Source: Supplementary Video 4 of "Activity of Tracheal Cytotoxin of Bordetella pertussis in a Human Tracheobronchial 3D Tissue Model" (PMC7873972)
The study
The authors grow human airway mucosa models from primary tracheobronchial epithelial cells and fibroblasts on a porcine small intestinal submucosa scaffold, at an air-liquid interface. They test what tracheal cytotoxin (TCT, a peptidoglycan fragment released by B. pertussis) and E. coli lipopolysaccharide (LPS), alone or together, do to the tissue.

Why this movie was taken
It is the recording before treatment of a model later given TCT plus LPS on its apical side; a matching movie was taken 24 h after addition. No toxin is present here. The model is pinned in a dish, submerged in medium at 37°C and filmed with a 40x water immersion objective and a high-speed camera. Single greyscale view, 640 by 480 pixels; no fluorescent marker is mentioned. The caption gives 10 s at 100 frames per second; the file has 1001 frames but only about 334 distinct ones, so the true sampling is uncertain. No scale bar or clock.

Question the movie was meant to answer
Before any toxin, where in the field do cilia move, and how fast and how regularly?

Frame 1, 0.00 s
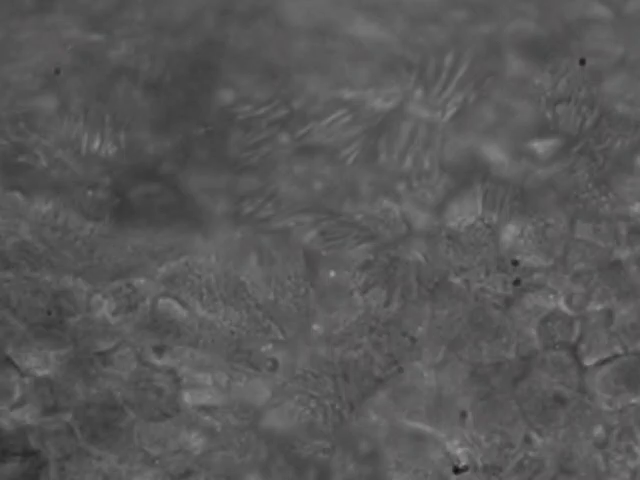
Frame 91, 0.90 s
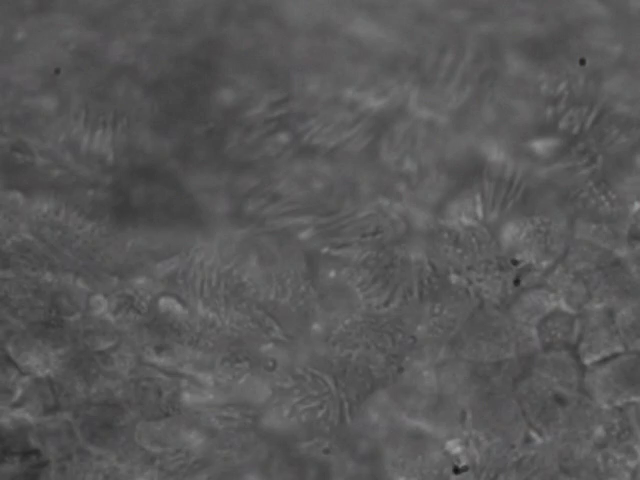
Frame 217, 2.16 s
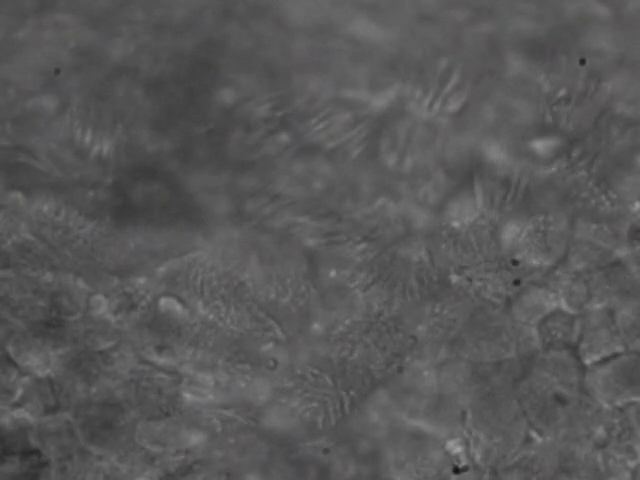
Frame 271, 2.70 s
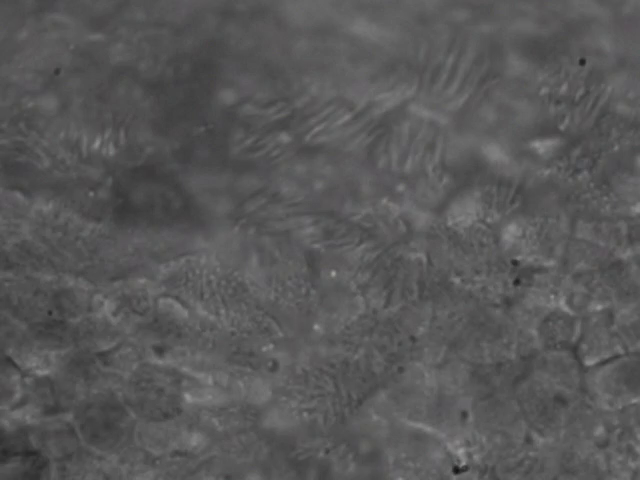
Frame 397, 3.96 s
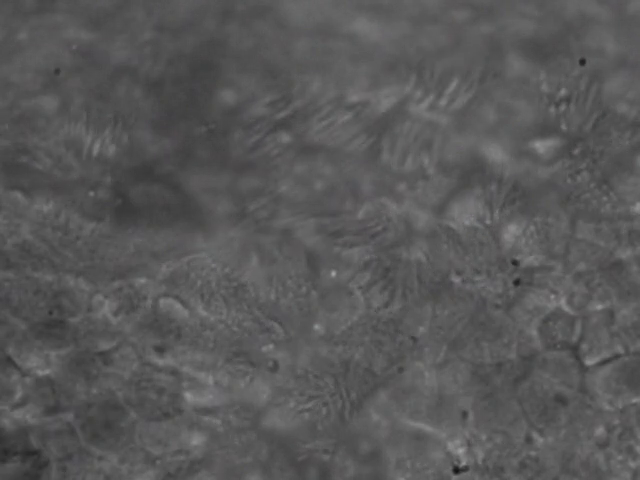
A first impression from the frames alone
The fast (19-19.5 per second) and slow (14 per second) rates are near mirror images about the limit set by 334 distinct frames, so the neighbours may share one rate. The background says only about 334 of 1001 frames are distinct, roughly one new image per 0.03 s, or about 33.3 images per second. At that rate a true 14.0 and a true 19.3 strokes per second give the same samples, because the two add up to 33.3. These are close to the two rates measured in adjacent groups. The overall range of 12-20 with a median near 16 also sits around the folding point of about 16.7. The posture recurrences in the notes (0.21, 0.36, 0.63 and 0.84 s) are all whole multiples of 0.03 s, so they cannot separate the two readings. Against this, the notes found no examined frame repeating its predecessor at 50 frames per second, which argues against simple triplicated frames. If folding is real, the claim that neighbours beat at different rates weakens and the stated speeds are ambiguous; if not, the contrast between neighbours stands.

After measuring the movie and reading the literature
Neighbouring cilia tufts really beat at different speeds
The suspicion that a fast and a slow group of airway cilia share one speed, and look different only because the movie holds too few distinct pictures, fails: none of the 501 pictures available repeats the one before, and the two groups carry separate rhythms, each with its own matching overtone.

The question is whether a fast tuft and the slower cilia below it beat differently, or whether one rate has been split in two by poor sampling. The first reader noted that 19.3 and 14.0 add up to 33.3, the image rate if only 334 of 1001 frames were distinct. The doubt deserved a test, and it fails. One limit comes first: only every second frame was available, so I tested 501 images and cannot prove 1001 distinct ones.

The rates are as the reader measured. The tuft peaks at 19.56 Hz, the shafts below at 14.07 Hz and the rounded cell at 18.96 Hz, steady in nearly all one-second windows. The sums, 33.63 and 33.03, miss 33.33 by about 0.3 Hz on either side.

The premise is false for the decoded frames. None of 500 consecutive pairs is a repeat, and nothing varies with a period of three, while triplicated or blended versions of the same cilia show it plainly, even with noise.

The cilia give independent evidence. A stroke is not a pure sine, so each group has an overtone at twice its rate, which should reappear at 50 minus twice the rate in frames taken 50 times per second. It does, at 10.78 Hz for the tuft and 21.86 Hz for the lower shafts. Phase coupling there beats all four control frequencies in 428 of 490 testable blocks, against 98 expected by chance and 42 at the place that 33.3 would predict. The best-fitting clock is 50.0 per second. Mirror peaks are absent in both groups, but strong in the artificial controls. Pixels carrying 19.5 and 14 Hz largely exclude each other.

Some results are weaker. Sixty-two blocks lack coupling, and only 294 of 490 show clear overtone power. The lower-shaft overtone is faint in half-length spectra. The rounded cell couples weakly, 0.30 against 0.21-0.25, and it and three other boxes have some power at the mirror rate, where several rates overlap.

None of five other movies shows repeats; overtone coupling recurs in Videos 2 and 3.

A fold at 25 Hz, caused by the half-rate copy, is possible in principle but could not make these groups equal, since they do not sum to 50. The absolute clock rests on the stated 100 Hz; Fig. 2A's mean near 16 Hz agrees, probably on that clock.

That low frame rates distort beat rate is known (PMC9178357), and frequency maps are established (PMC10394421). Folding is not real here. The contrast between this one pair stands; its cause is untested, and it looks ordinary.

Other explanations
1. 334 distinct frames, folding at 16.7 Hz: for, sums of 33.0-33.6; mirror ratios of 1.6-3.2x in four boxes with mixed rates. Against, 0 of 500 repeats, no period 3, mirror in 43 of 477 blocks, clock 50.0. About 1%.
2. Interpolation from 33.3 to 100 per second: predicts residuals periodic in 3 and mirror peaks; both controls show mirrors and the blend control shows the residuals, the movie shows neither. About 1%.
3. Folding at 25 Hz caused by the every-second-frame copy used here (19.6 might be 30.4): not excluded by my spectra. Fig. 2A's mean near 16 Hz speaks against it. Two groups would share a rate only if they summed to 50; these sum to 33.6, so the contrast survives. About 2%.
4. Wrong absolute clock: would scale all rates and leave the ratio 1.39. Methods state 100 Hz; Fig. 2A agrees but probably on the same nominal clock. About 5%, independent of the rest.
5. Origin of '334': 1001/3 rounded up, perhaps the size of an every-third-frame copy, or a near-duplicate count tripped by strokes recurring about every 3 kept frames (lag 3 least different). Untested inference.

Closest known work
PMC9178357 (opened by passages), nearest: mouse airway and ependymal cilia filmed above 600 fps and down-sampled; 30 fps impairs airway CBF and at least 150 fps is advised. Same: frame rate can falsify beat rate. Differs: no suspected duplicate frames, no neighbour contrast tested by mirror or overtone. By its advice even 100 fps is low. Mouse airway at 37°C averaged 19.2 +- 7.2 Hz there, so both rates here are ordinary.
PMC10394421 (opened by passages): per-pixel CBF maps and within-field frequency distributions in airway cultures. Same: spatially resolved rates in one field. Differs: passages read do not test neighbouring tufts.
PMC4448827 (not opened; opening only): general sampling artefacts.
PMC7873972 (source; passages, Figs 1 and 2, Supplementary Fig. 5).
Left as new: nothing beyond a check of this one file.

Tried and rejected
A first frame-pair script returned no output; rerun as a check. A scan of pivot sums without offset controls was uninformative because the background spectrum is not flat; its bump at sum 36 (+0.18) is not at 33.3. It was replaced by the offset-controlled tests and the clock scan. The first rounded-cell coupling test settled on its 16.3 Hz peak (0.34 against 0.22-0.24); it was redone at 18.96 Hz and came out weak (0.30 against 0.21-0.25). Video 6 showed a 3% modulo-3 ripple in whole-frame differences; with keyframes removed and moving pixels only it is 0.737/0.747/0.733, small and unlike the controls. Near-duplicates at lag 3 fit strokes recurring near 16.7 Hz; Videos 1 and 3, with slower cilia, lack that minimum.

